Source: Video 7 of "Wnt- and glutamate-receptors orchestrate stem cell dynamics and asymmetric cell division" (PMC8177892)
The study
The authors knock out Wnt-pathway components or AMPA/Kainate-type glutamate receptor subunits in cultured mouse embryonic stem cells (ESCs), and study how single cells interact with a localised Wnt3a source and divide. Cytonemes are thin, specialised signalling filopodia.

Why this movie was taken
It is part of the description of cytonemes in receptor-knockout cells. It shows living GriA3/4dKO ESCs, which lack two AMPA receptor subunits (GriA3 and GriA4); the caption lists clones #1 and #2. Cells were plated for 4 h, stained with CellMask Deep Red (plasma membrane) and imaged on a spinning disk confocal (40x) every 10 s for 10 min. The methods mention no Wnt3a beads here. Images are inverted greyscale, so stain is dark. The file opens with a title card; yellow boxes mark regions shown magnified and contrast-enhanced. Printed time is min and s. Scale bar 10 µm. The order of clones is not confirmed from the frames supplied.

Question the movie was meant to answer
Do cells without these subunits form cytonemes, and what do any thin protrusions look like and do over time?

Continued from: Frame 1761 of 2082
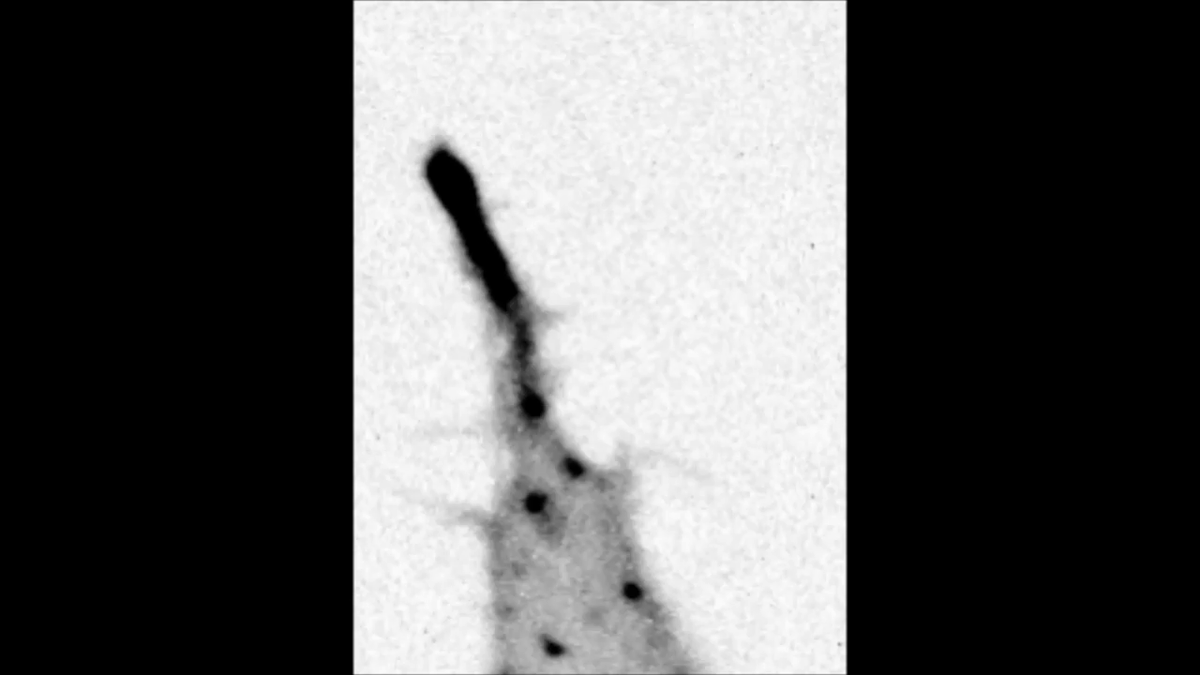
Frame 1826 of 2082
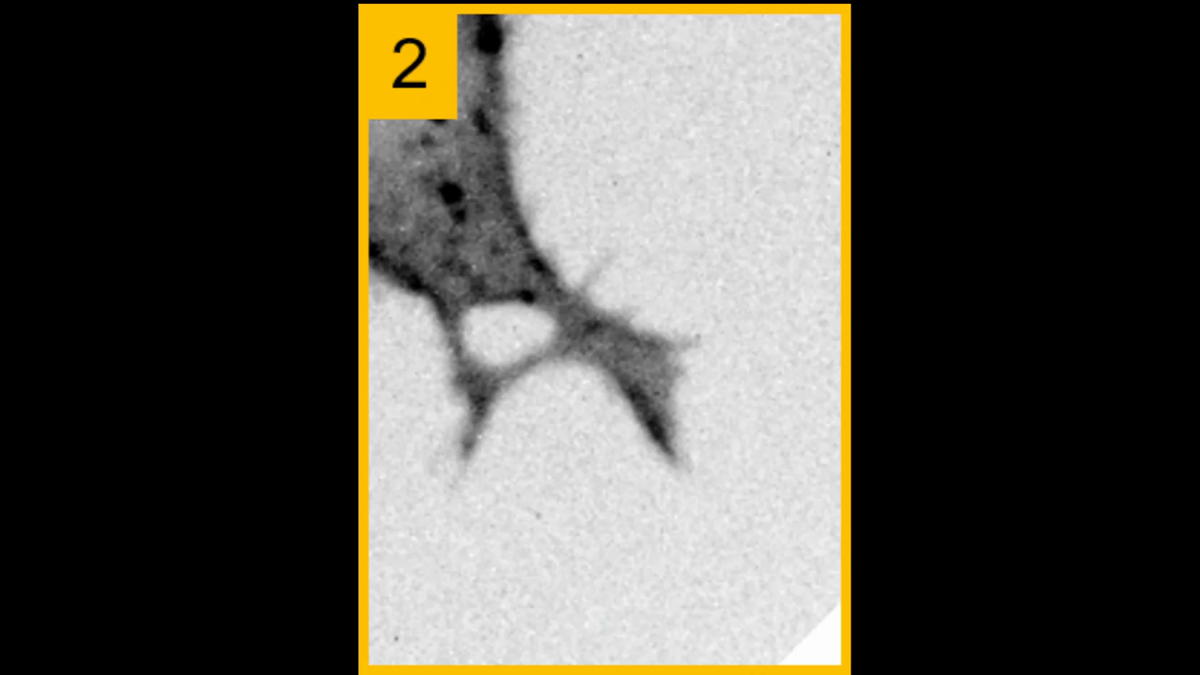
The replay has returned the clone #2 cell to 00:00, so its thick neck and restored neck threads are not regrowth; the new information is the anatomy of its forked end. Two arms taper to points and are joined by a thin bridge, which closes off a smooth, rounded window beside the cell body. The bridge and the edge between the arms curve inward, consistent with tension between adhered tips. The window could be a hole opened in a stretched sheet or a gap left when the arms fused, and this moment cannot decide between them.

Endosomes stop near the window's rim, so the arms are almost organelle-free, like clone #1's sheet. One arm is a small web stiffened by a densely stained edge, probably a fold or a bundled actin rib.

Only short spikes and faint tip extensions are visible even at enhanced contrast, so the long threads noted later on these arms probably formed after 00:00, unless they began out of focus.

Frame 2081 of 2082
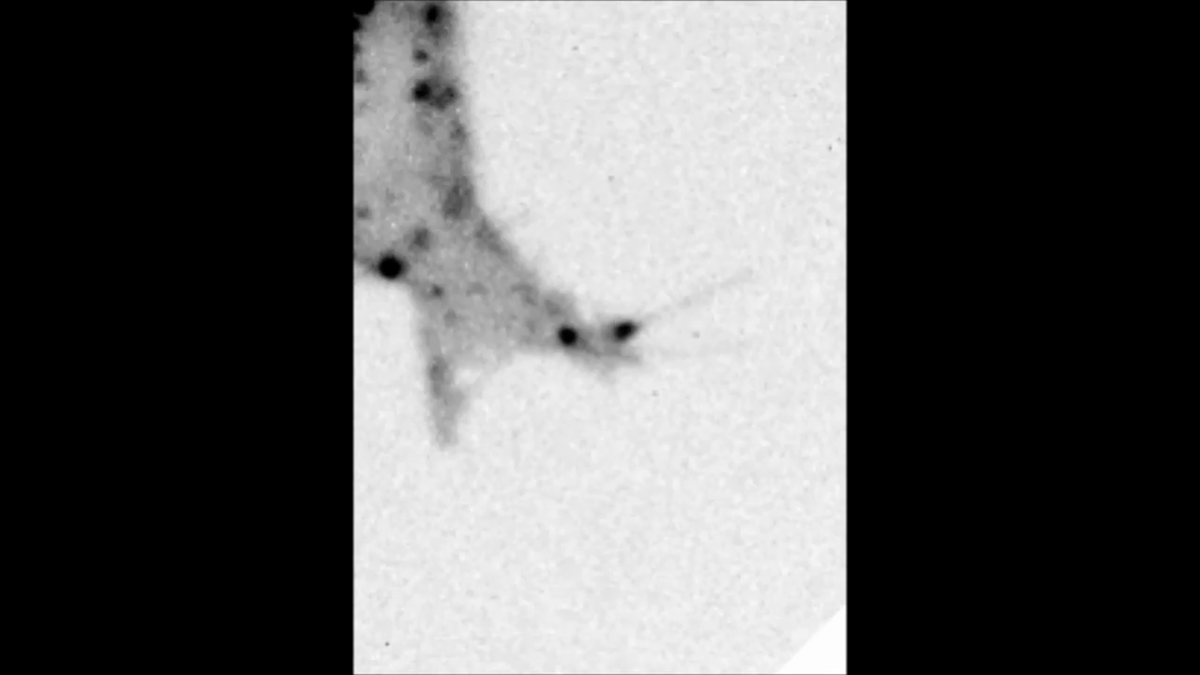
The clone #2 cell rebuilds its forked end by trading sheets for long threads that touch and bridge. Within about 10 s the webbed arm turns into a tapering 14 µm process, which sweeps from pointing outward to pointing along the body by 00:50 and is gone by 01:10. A second straight thread then stands on the same arm at 12 µm between neighbouring images and grows past 15 µm before being lost by 03:00. Such full-length appearances are too fast for tip growth alone, so a filopodium has probably swung into focus. Near 05:00 a thinner thread of about 9 µm extends from the arm's tip and vanishes.

The window narrows as its bridge draws up to the body edge and merges with it by about 03:20, with no loose strand left behind. The other arm flattens into a small blade, then forks into two long threads, and a pale, toothed veil, probably branched actin, spreads between the arms. At about 06:50 one of these threads, 14 µm or more, sweeps across to the first arm, and a strand then joins the two, enclosing a new window. This shows how a window like the one at 00:00 can arise, by a thread bridging two arms. A sheet fills the gap by the end, as two fresh threads point outward from the first arm.

Endosomes enter both arms, so their near-absence was temporary. Both clones therefore make dynamic, cytoneme-like threads without GriA3/4. Whether these handle Wnt, or match wild-type lengths and rates, remains untested here.

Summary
Mouse ESCs lacking GriA3/4 hold their bodies nearly still while remodelling their edges. Filopodia-like threads probably lengthen when actin bundles assemble at the tip faster than retrograde flow and disassembly remove them; branched actin probably drives the broader sheets. CellMask reports only membrane, so these actin roles are inferred.

The clone #1 cell lengthened a flank thread from about 14 to 30 µm in just over 2 min, then folded it back. A sheet spread at its base and grew a second thread, which the first touched and apparently joined. The resulting thread reached about 19 µm and fell to 8 µm in the last minute or so. The opposite shoulder made and lost a 14 µm thread in about 3 min.

The clone #2 cell made a series of threads, up to about 13 µm, from one flank corner, kept a neck thread of more than 20 µm for about 5 min, and exchanged sheets, bridges and windows for successive threads at its forked end. Its neck thinned from about 4 to 1.5 µm behind a nearly fixed, densely stained tip.

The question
The movie answers the question partly. One cell from each GriA3/4dKO clone forms long, thin, cytoneme-like protrusions, so neither subunit is required to build them. This agrees with earlier work in which blocking AMPA/kainate receptors left ESC cytoneme formation unchanged but reduced the response to a Wnt3a bead (PMC7132109). The threads taper, reach roughly 10–30 µm, and lengthen, sweep, bend, touch each other and retract within minutes. Several grow from nearly stationary edges, which favours active outgrowth, although some could be retraction fibres or have swung through focus. Frames 181–361 and 605–1117 show this for clone #1; frames 1213–1365, 1605–1761 and 1929–2081 for clone #2. The one wild-type cell in the same paper's Video 1 also carries a flank thread, about 14 µm long, that kinks and shortens, so nothing here is obviously unlike wild type, but one cell cannot establish normal number or length. The earlier work also counts the long tapered ends of ESCs as large cytonemes, so the narrow ends here may qualify too. Wnt handling is untested, and replays are not independent events.

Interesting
First, protrusions of the same cell touch and merge: the folded thread and its neighbour in clone #1 (frames 1045–1077), two neck threads (1613–1633) and a thread bridging two arms in clone #2 (2049–2061). Merging could thicken a process or close a window. I am confident of the meetings and less so of adhesion or fusion. Imaging E-cadherin and F-actin in three dimensions would test it.

Second, bent threads behave in two ways. Clone #1's kink drifted about 4 µm toward the cell before the thread shortened (989–1033), whereas clone #2's bend stayed put until the outer part was lost (1665–1701). Retrograde flow and a local attachment, respectively, are my guesses. Labelled actin and adhesion proteins, with myosin inhibition, could separate them.

Third, threads sweep through wide angles in tens of seconds and sometimes appear at full length between images (1625–1629, 1933–1949). Twisting of the actin shaft makes filopodia sweep in other cells and in mouse ESCs (PMC8960877), and would widen the area searched for a Wnt source. The sweeping is clear; the cause is a guess. Fast volume imaging of labelled actin would test it.

